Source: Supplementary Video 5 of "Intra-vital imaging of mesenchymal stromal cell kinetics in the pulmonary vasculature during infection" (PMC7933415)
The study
The authors inject fluorescently labelled mesenchymal stromal cells (MSCs) into a vein of anaesthetised, ventilated C57BL/6 mice, healthy or with E. coli pneumonia, and film the lung surface through a chest window to follow the cells in the small vessels.

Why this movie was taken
The text cites it where FITC-dextran (150 kDa), a plasma marker that outlines vessels carrying blood, is infused to locate CFSE-labelled MSCs in the vascular tree. It is a single-panel greyscale fluorescence recording; CFSE and FITC are both green dyes and would appear in the same channel. The file's caption gives only its number, and the first and last frames show bright spots but no clearly outlined vessels, so the match to the dextran experiment is not certain. Whether the animal was healthy or infected, the time after MSC injection, the objective, the scale and the playback speed are not stated. No clock or scale bar is visible in the frames supplied.

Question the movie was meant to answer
Where are the labelled MSCs in relation to the lung vessels, and what happens in the field as the plasma marker is infused?

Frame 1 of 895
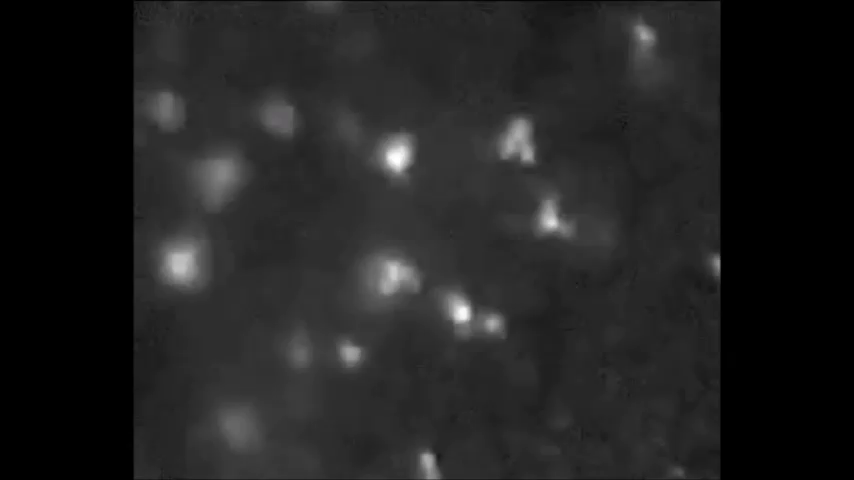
The subpleural microcirculation of a living mouse lung is holding labelled mesenchymal stromal cells (MSCs) that arrived through a vein. Blood from the right heart passes through branching arterioles into a dense capillary mesh wrapped around the alveoli. Capillaries are typically narrower than a suspended MSC. In other work injected MSCs stay in the lung's microvessels and not in its large vessels [PMC9699424], and their size matters more for this than their adhesion [PMC11606219]. CFSE binds proteins inside the cells, so the bright bodies here are most likely MSCs, though cell fragments or dye taken up by phagocytes could look similar.

More than a dozen bodies are scattered singly or in close pairs. Some are compact; others are forked or three-cornered, as expected if cells deform into capillary branches, though adjoining cells could give the same outline. The blurred ones probably lie deeper, above or below the focal plane.

The tissue between them is dark and no vessel is outlined, so little or no plasma marker is detectable yet. If 150 kDa FITC-dextran enters, it should fill perfused lumens, placing cells within or beside them and exposing unfilled, possibly obstructed segments. One frame cannot show whether the cells are arrested or whether blood is flowing.

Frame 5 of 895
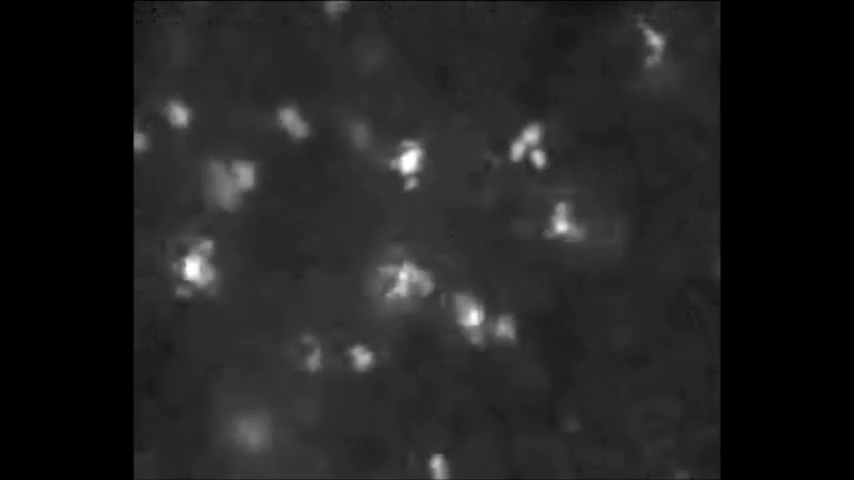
The lung surface is moving and carrying its lodged cells with it. Nearly all the labelled bodies shift the same way by a similar amount and keep their spacing, so tissue motion explains this better than cells travelling in blood. Ventilation is the likely driver, perhaps with the heartbeat, and the same motion probably brings cells into the focal plane, since many sharpen together. The shared movement suggests that these MSCs are held in place, but the interval is too short to show lasting arrest.

The sharper view corrects the first note: one forked body resolves into three rounded parts, which could be clustered cells, fragments or lobes of one cell squeezed into capillary branches. Others show uneven arms or a small satellite piece. This detail comes from focus, so it is not evidence that cells spread or broke up now.

The surrounding tissue stays dark, so FITC-dextran has not visibly filled any vessels.

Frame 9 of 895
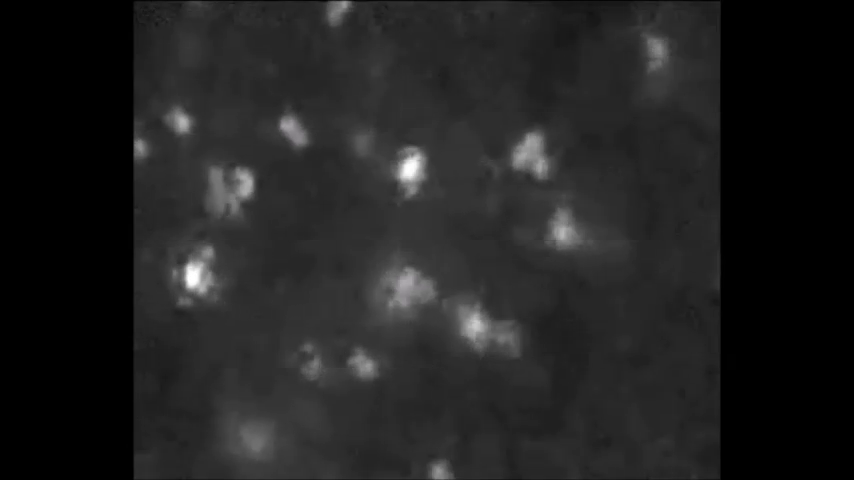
The lung continues its displacement, and the lodged MSCs go with it: almost every labelled body shifts in the same direction by a similar small distance and keeps its neighbours. This extends the evidence that the cells are held in the tissue rather than drifting in blood, still only over a few frames.

The tissue also seems to move in depth, and unevenly. The three-lobed body and the clusters near the centre blur together, while a pair toward one side sharpens and one member appears as a curved body around a darker middle. A curved lung surface tilting as it inflates or deflates would probably do this. The lobes have therefore most likely not fused, since their merging accompanies a general loss of focus. The curved cell may be bent around the capillary mesh, but a defocus ring could look alike.

No lumen fills with FITC-dextran, so the cells' vessels remain unidentified.

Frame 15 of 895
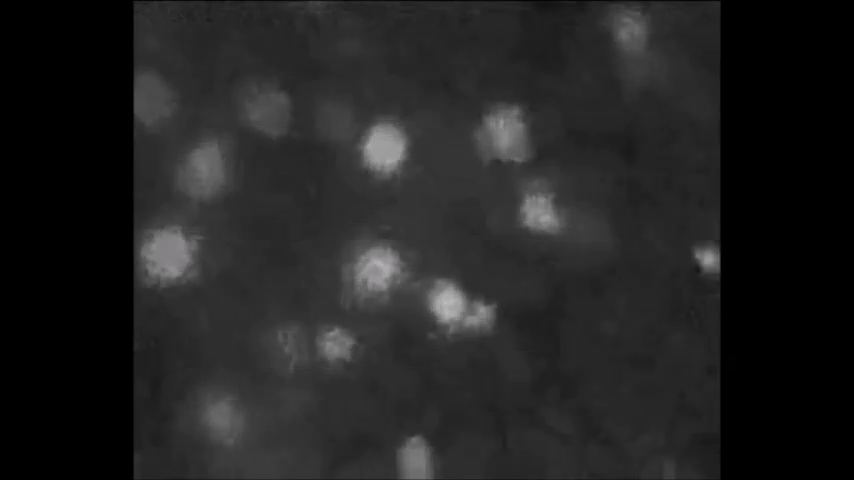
The ventilated lung swings back here, most likely as the next inflation begins, and carries its lodged MSCs opposite to their earlier drift and past the positions they held at the start. The drift took most of the earlier frames, whereas this sweep is much faster, and bodies far apart move by nearly the same amount, so they are still riding with the tissue. The three-lobed body first separates again into distinct rounded parts, which confirms that its earlier merging was not fusion. Focus then fails first in the cells on one side and later across most of the field, supporting a tilting or curved lung surface rather than each cell changing on its own.

By the end many cells appear as broad, even discs. Such rapid, shared enlargement is defocus, not MSCs rounding up or swelling. The ring-like cell passes to a blurred patch as focus is lost, so its outline depends on focus, which weakens the suggestion that it was bent around capillaries.

The neighbours keep their arrangement while a bright body enters at one edge with the same shift, so it was probably already lodged in adjacent tissue rather than newly delivered by blood. FITC-dextran still outlines no vessel.

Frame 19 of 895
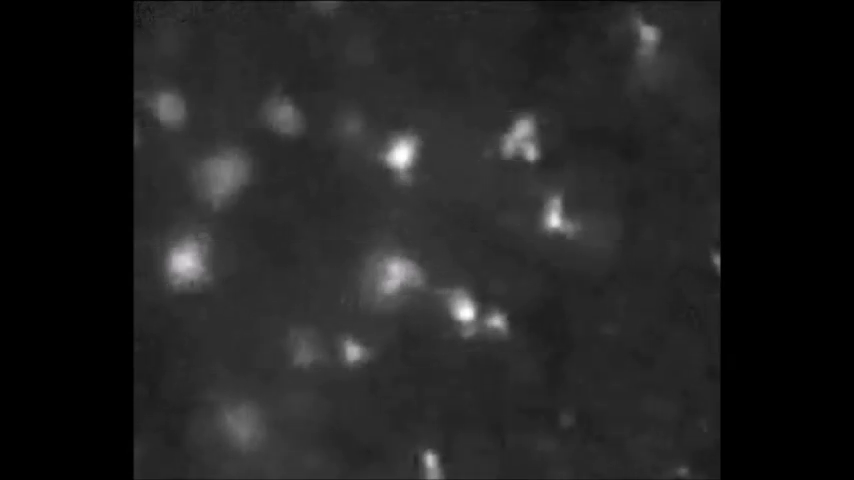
The lung now appears to be on the return part of its motion, bringing its lodged MSCs back toward the focal plane. Nearly all the cells move together by a similar distance, and a bright body that had come into view at the margin slides back out, so the shift has probably reversed. An out-and-back movement fits ventilation, perhaps with a heartbeat contribution, and is hard to explain by blood carrying cells forward.

The broad discs shrink and brighten within a frame or so, confirming defocus rather than swelling. The three-lobed body regains its separate parts and a neighbour becomes L-shaped again, so these shapes outlast the motion and may reflect cells or clusters bent at capillary branches. A faint strand reaches from one bright cell toward a larger neighbour; it could be a drawn-out cell process, or a trace of label in a vessel. Cells on one side stay blurred, probably lying at another depth.

The tissue between cells remains dark, with no FITC-dextran-filled vessels.

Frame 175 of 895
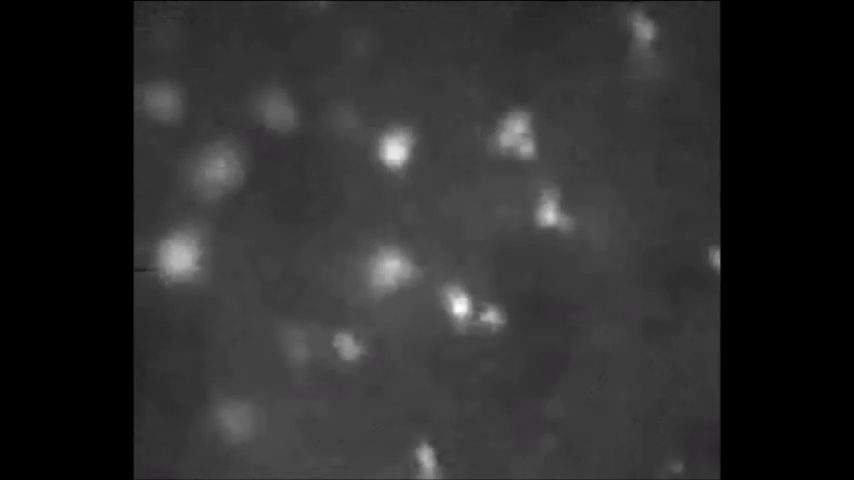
Plasma marker has probably just washed into the lung's capillary bed while the MSCs stay lodged. After many strokes with dark tissue, the space between the cells brightens over about 20 frames, roughly one stroke, peaks near frame 169 and is already starting to fade. The filling is ordered: tissue beside the pair next to the large central body, and tissue between the ring-like cell and the uppermost central body, brighten about six to eight frames before the margin beyond the three-lobed body. FITC-dextran reaching some capillary territories through shorter or faster paths would do this. A change in camera gain should brighten tissue and cells in proportion and everywhere at once, yet the tissue gains about 40% and moderately bright cells only about 7%. No vessel wall is resolved, so the marker is seen as a glow from capillaries too fine or too deep to separate.

At matching points in the cycle the same bodies keep the same neighbours, and none has clearly left or arrived. Earlier frames only suggested arrest; this shows it for the interval. The three-lobed body, the L-shaped cell and the faint strand all return at best focus, so these shapes are stable, and the strand is more likely a fixed process or trapped label than moving material.

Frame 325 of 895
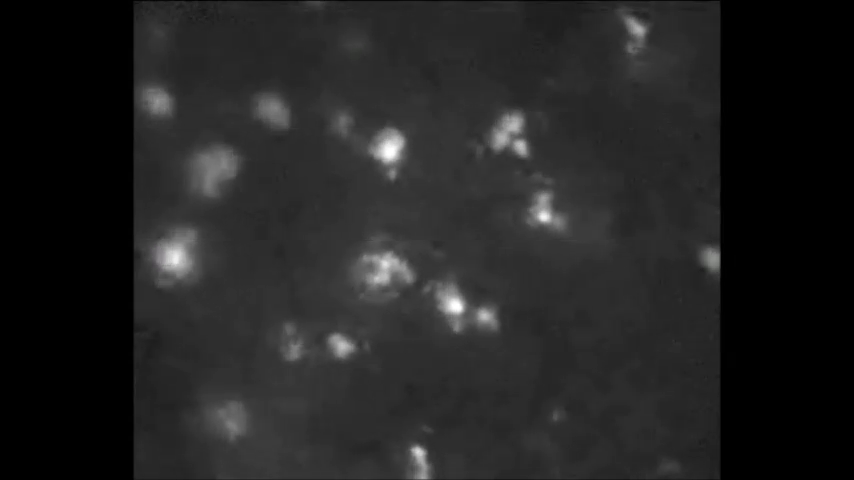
The plasma marker clears from the lung's capillary bed while the MSCs remain lodged. The tissue haze falls to half its peak within about one stroke and is almost back to its starting level by about frame 200, at every phase of the lung's cycle. A small bolus of FITC-dextran would behave this way: its concentrated front crosses the capillaries, then mixes into the whole plasma volume. In dog lungs, FITC-dextran injected into the lobe's artery has been filmed crossing the microvessels in the same manner [PMC7145899]. Dextran of 150 kDa should largely stay in plasma, but the residue after this dose is barely above the earlier level.

At matching points every body keeps its neighbours, with no clear departure or arrival, which extends the evidence for arrest over many more strokes, through a marker passage that dislodged none of them.

At best focus the large central body now shows short branches within a fainter rim, and small satellites lie beside the round and three-lobed bodies. MSCs squeezed into several capillary branches would probably look like this, as would fragmenting cells or label taken up by phagocytes. Because most bodies gained detail together, sharper focus and lower haze explain this better than simultaneous break-up.

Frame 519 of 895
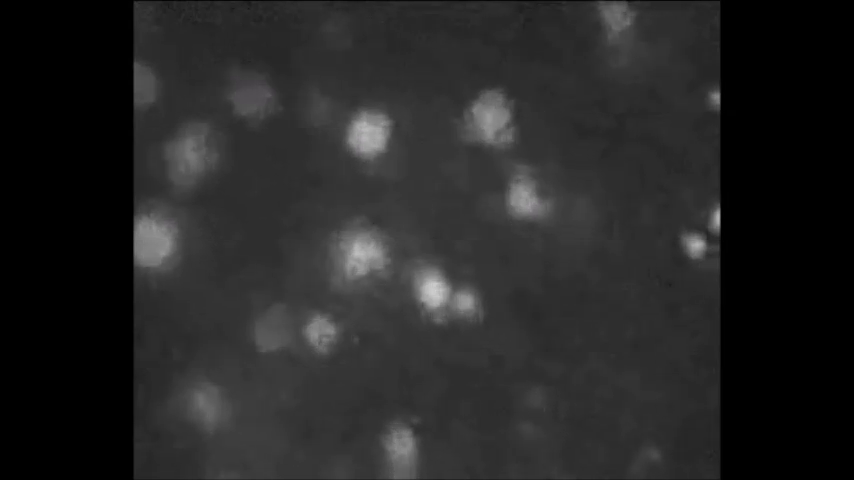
A second wave of plasma marker has crossed the lung's capillary bed during this interval, again without dislodging the MSCs. The tissue begins to brighten near frame 379, peaks near frame 393 and loses half the gain within about another stroke. The same two territories fill first, beside the pair next to the central body and between the ring-like cell and the uppermost central body, about six frames ahead of the outer margins. A repeated filling order is what fixed vessels would impose, and it makes stray light or a change in gain unlikely. Afterwards the tissue settles slightly paler than before the wave, as expected if some 150 kDa FITC-dextran stays in the plasma.

The lung keeps a regular stroke of about 17 frames. The cells stay near focus for most of it, then shift together and blur within a few frames, as brief inflations from an end-expiratory rest would probably produce. The extra bodies at one margin appear only in the displaced phase, so they are adjacent lodged cells rather than new arrivals.

At best focus the central body again shows its short branches, so this is probably a stable structure: MSC material moulded into several capillary segments, a fragmented cell, or label inside phagocytes. No lumen wall is resolved around any cell.

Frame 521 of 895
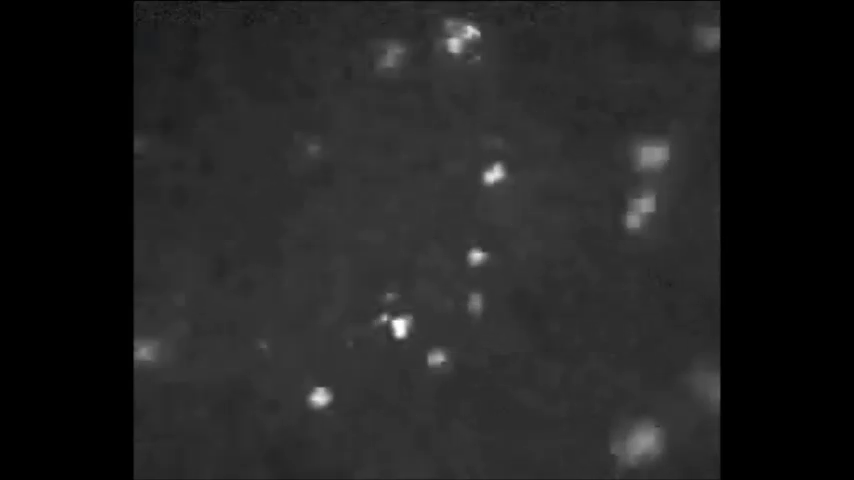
The recording now most likely samples a different part of the lung, so this is not a sudden rearrangement of the MSCs. Within two frames the whole set of labelled bodies is replaced, including the branched central body and its neighbours; a lung stroke would have carried that pattern along intact. The evidence for lasting arrest therefore applies only to the earlier field and must be rebuilt here.

The labelled bodies here are mostly smaller and sharper, some two-lobed or with satellite specks, and one is a cluster of bright fragments around a darker middle. They could be MSCs squeezed into capillary branches, cell fragments, or label inside phagocytes. Focus or magnification may also have changed, so their smaller outlines do not show that cells shrank.

Three bodies lie roughly in file, perhaps along one small vessel, but the tissue around them is dark and no lumen is outlined. Any FITC-dextran left in the plasma from the earlier waves is too dilute to show the vessels here.

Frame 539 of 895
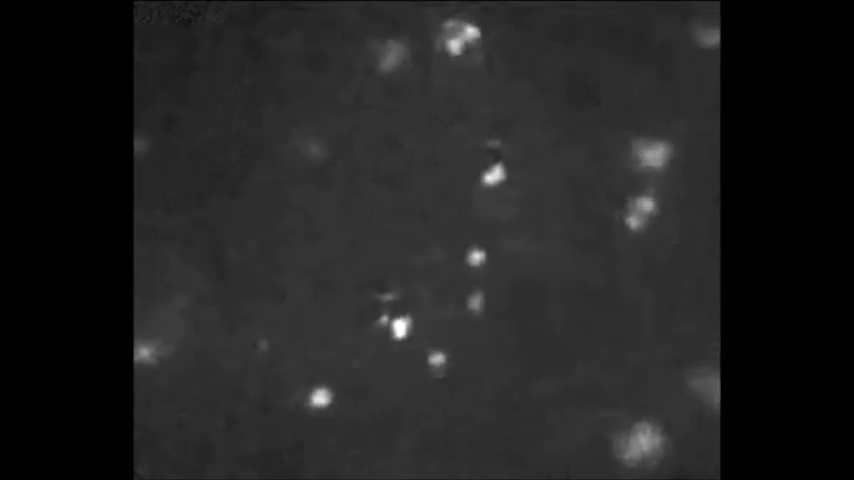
The lung makes one brief stroke here and carries its labelled bodies out and back without dislodging them. They stay nearly still, shift together to one side within a few frames, then return to almost the same places. The file of three keeps its spacing throughout. This rest-and-stroke rhythm again fits ventilation and begins to rebuild the case for arrest in this field, though one cycle cannot show lasting retention.

At the displaced phase the central bodies spread into discs, while several toward one side sharpen. One broad, blurred body there resolves into irregular lobes, and a neighbour at the margin shows short projections. These bodies therefore probably lie at a different depth, or the lung surface tilts during the stroke. The lobes could be an MSC moulded into several capillary branches, a cluster, or fragments; their smooth look at rest is only defocus.

The tissue between them stays dark, so FITC-dextran has outlined no vessel around the file or any other body.

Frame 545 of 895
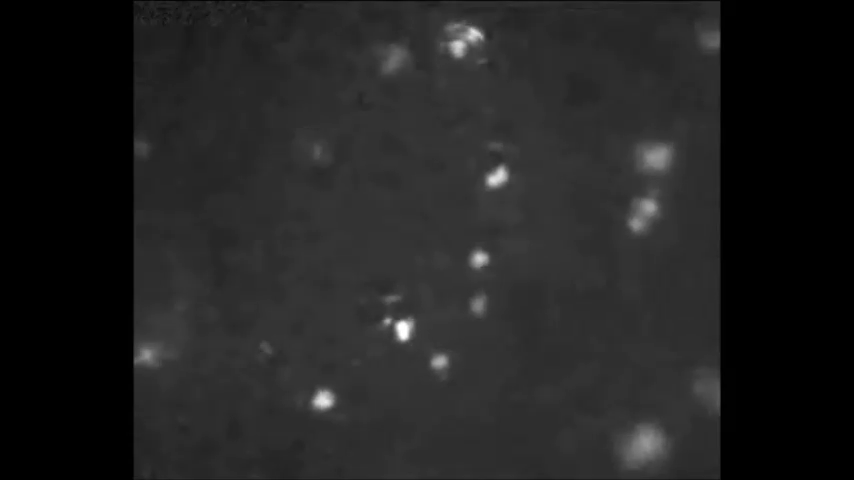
The lung is between strokes and almost at rest, and the labelled bodies hold their places in it. All of them creep by the same very small distance in one direction, much less and more slowly than in the last stroke, with no change in spacing, including the file of three. Slow recoil toward the end-expiratory position or a small heartbeat contribution would probably produce this, whereas cells carried by blood should separate from their neighbours. The paired specks beside the brightest body also keep their positions, so they are probably lodged or attached there, whether they are MSC processes, fragments or label in a neighbouring phagocyte.

The large blurred body toward one side looks slightly smoother, which fits a minor focus change rather than a change in the cell.

The tissue remains dark and FITC-dextran outlines no lumen. This short quiet phase adds only modest support for retention and does not show whether plasma is flowing past the cells.

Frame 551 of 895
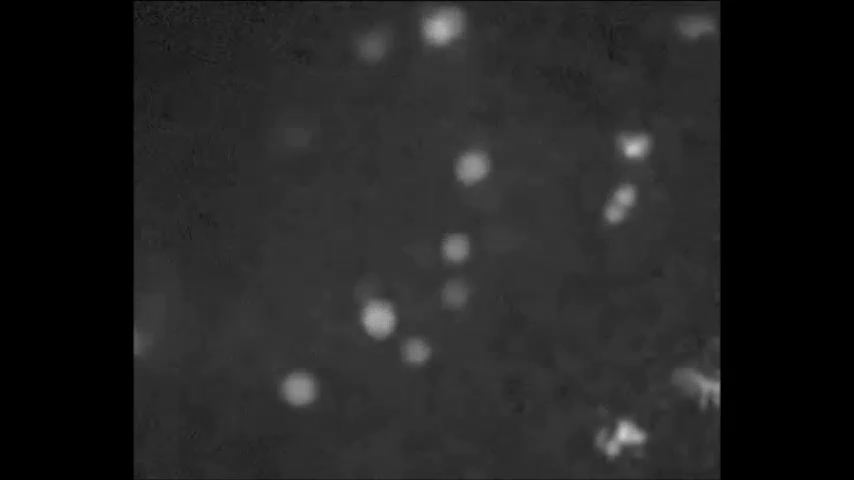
The lung enters a second stroke in this field, and the labelled bodies again ride with the tissue. Almost no movement is followed by one quick shared shift, then a hold at the displaced position; every body moves a similar distance and the file of three keeps its spacing. A quick rise and a hold fit a ventilator inflation, though airway pressure is not shown. Retention is now supported across two strokes, still a short test.

Depth changes with the stroke as before. The central bodies blur into smooth discs, and the fragment cluster and the paired specks are lost within them, so nothing has fused or rounded up. Toward one side, the two-lobed pair separates more clearly, the broad body resolves again into irregular lobes, and its marginal neighbour shows projections. Their return at the same phase makes them stable structures, probably MSCs moulded into capillary branches, clustered cells or fragments.

FITC-dextran still outlines no lumen, so whether these bodies lie inside vessels remains untested.

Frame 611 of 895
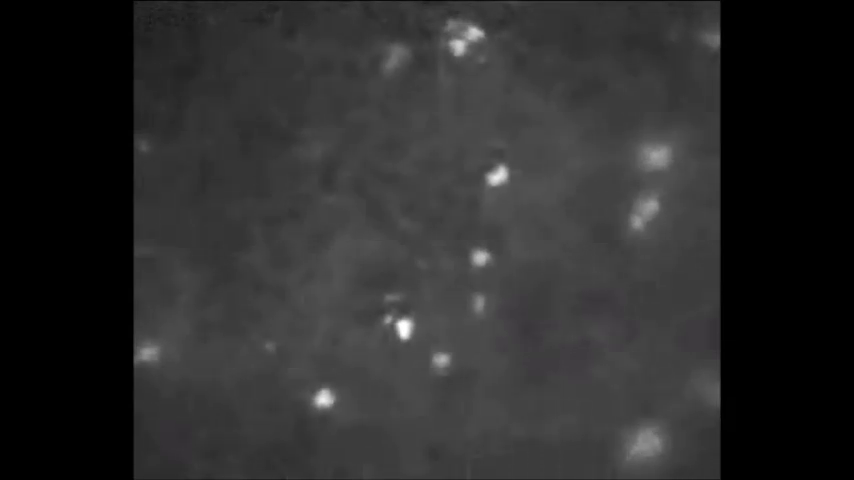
Plasma marker has washed through the lung's capillary bed in this field. The tissue is dark through the earlier strokes, starts to brighten near frame 573, peaks near frame 589 and loses about half its gain over the next stroke or so. It fills in patches: the tissue beside the file of three, and the tissue on its far side away from the pair, brighten first, while the tissue between the top of the file and the two-lobed pair lags by about ten frames. Ordered, patchy filling followed by even brightness fits a FITC-dextran bolus reaching capillary territories by paths of different length or resistance. Camera gain does not explain it, because tissue gains about two thirds while moderately bright bodies gain little more than a tenth.

The late territory borders the upper file, so lodged cells might be slowing its inflow; but it does fill, and a longer supply path would give the same lag. Blocked flow is not shown.

The same bodies, including the file of three and the specks beside the brightest one, keep their arrangement through these further strokes and through the marker passage, strengthening the case for retention. Small dark areas beside the brightest body could be air space, unfilled capillary or an image-processing effect. No vessel wall is resolved, so an intravascular position is not shown directly.

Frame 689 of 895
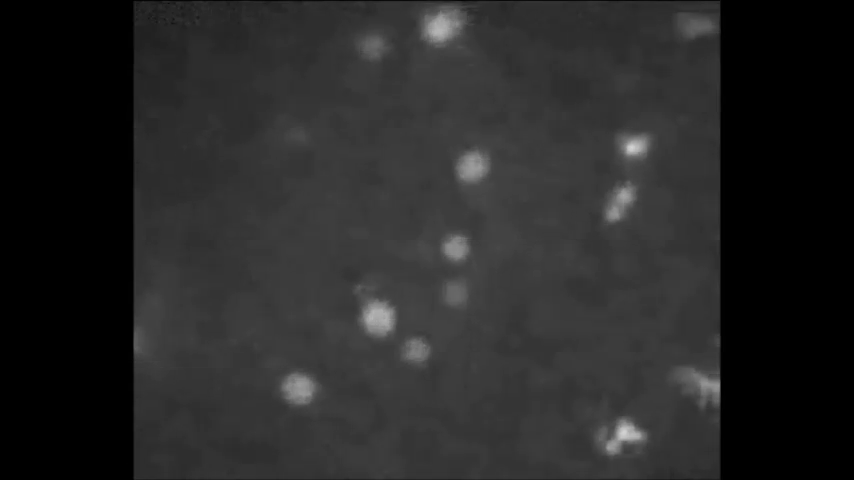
The concentrated front of the plasma marker has left the lung's capillary bed, and a fainter residue remains. At matching rest positions the tissue has gone from pale and patchy to darker and nearly even, but it levels off about a tenth brighter than before this wave arrived. That is what 150 kDa FITC-dextran should do: most of the bolus passes and dilutes into the whole plasma volume, and what stays in the blood keeps a weak, uniform glow in every perfused capillary. The MSC-like bodies do not dim comparably, which again argues against a change in gain.

Small dark areas beside the brightest body and above the file of three persist without the haze, making unfilled capillaries a weaker explanation than an image-processing effect.

The lung still returns quickly, drifts slightly near rest, then is displaced again. The file, the specks and the lobed bodies recur at the same phases, extending the evidence for retention. Still, no lumen wall is outlined, so their exact vascular position remains unresolved.

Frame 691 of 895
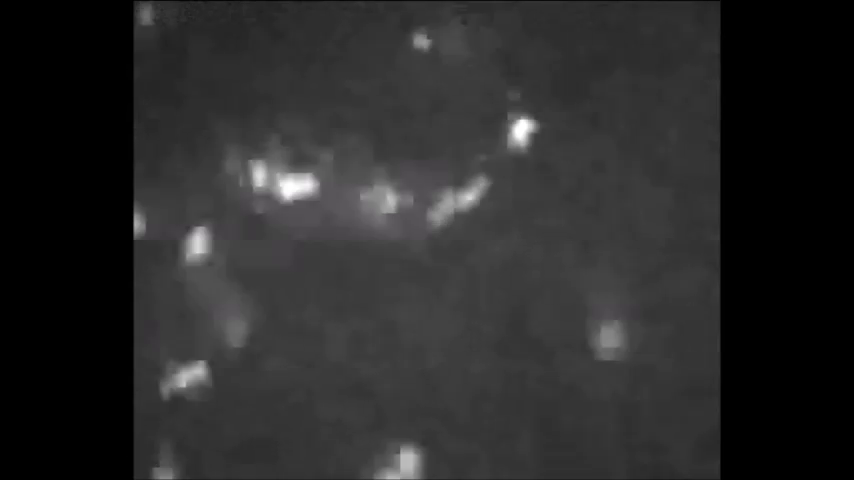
The recording now most likely samples a third part of the lung, since the whole set of labelled bodies is replaced within two frames, including the file of three that had kept its spacing through every stroke. Retention in the second field therefore stands up to this cut, and it must be tested again here.

These bodies form a more suggestive pattern than before. Several lie along a curved path, and a two-part, rod-like body is elongated along that curve. MSCs lodged in series in one small vessel, perhaps an arteriole curving around alveoli, would probably look like this, each stretched by the lumen; cells in separate capillaries could align by chance.

A faint haze surrounds part of the curve, and a dim streak leads from one body toward a blurred neighbour. These could be FITC-dextran in a vessel, deeper cells or scattered light, but the blocky image just after the cut makes their edges unreliable. No continuous lumen is outlined, so an intravascular position remains a guess.

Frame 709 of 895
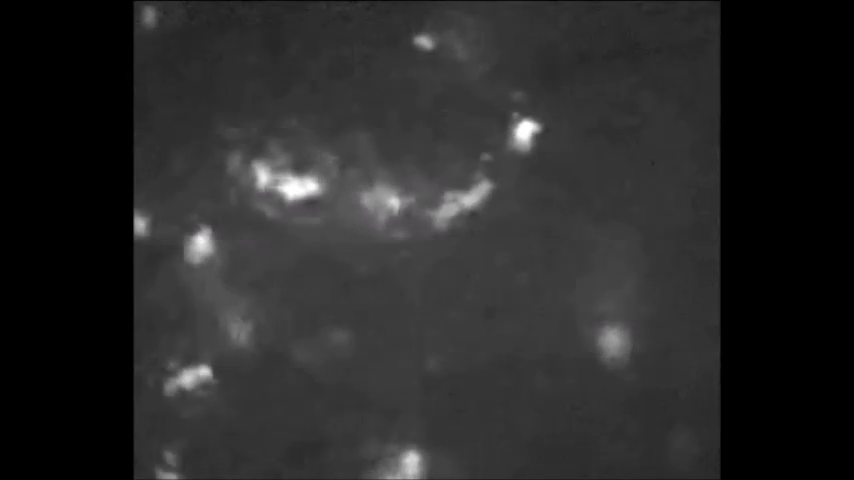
The lung makes a stroke in this third field and carries its labelled bodies out and most of the way back. They shift together quickly, hold displaced while focus starts to recover, then return. The curved series keeps its order, which begins to support retention here. The isolated body away from the curve moves somewhat farther and sharpens as most others blur, so the tissue probably stretches or tilts, with that body at another depth.

As the image recovers from the cut, the rod-like body looks nearly continuous, so the two-part division in my last note was partly blockiness. The pair at the curve's end now appears joined, with faint curved strands and specks around it, and a small speck lies between the rod and the next bright body. These fit one or more MSCs moulded into a branching vessel, or fragments and label taken up by phagocytes.

The dim streak persists through the stroke, so it is probably real label, either a deeper cell or FITC-dextran. No continuous lumen is outlined.

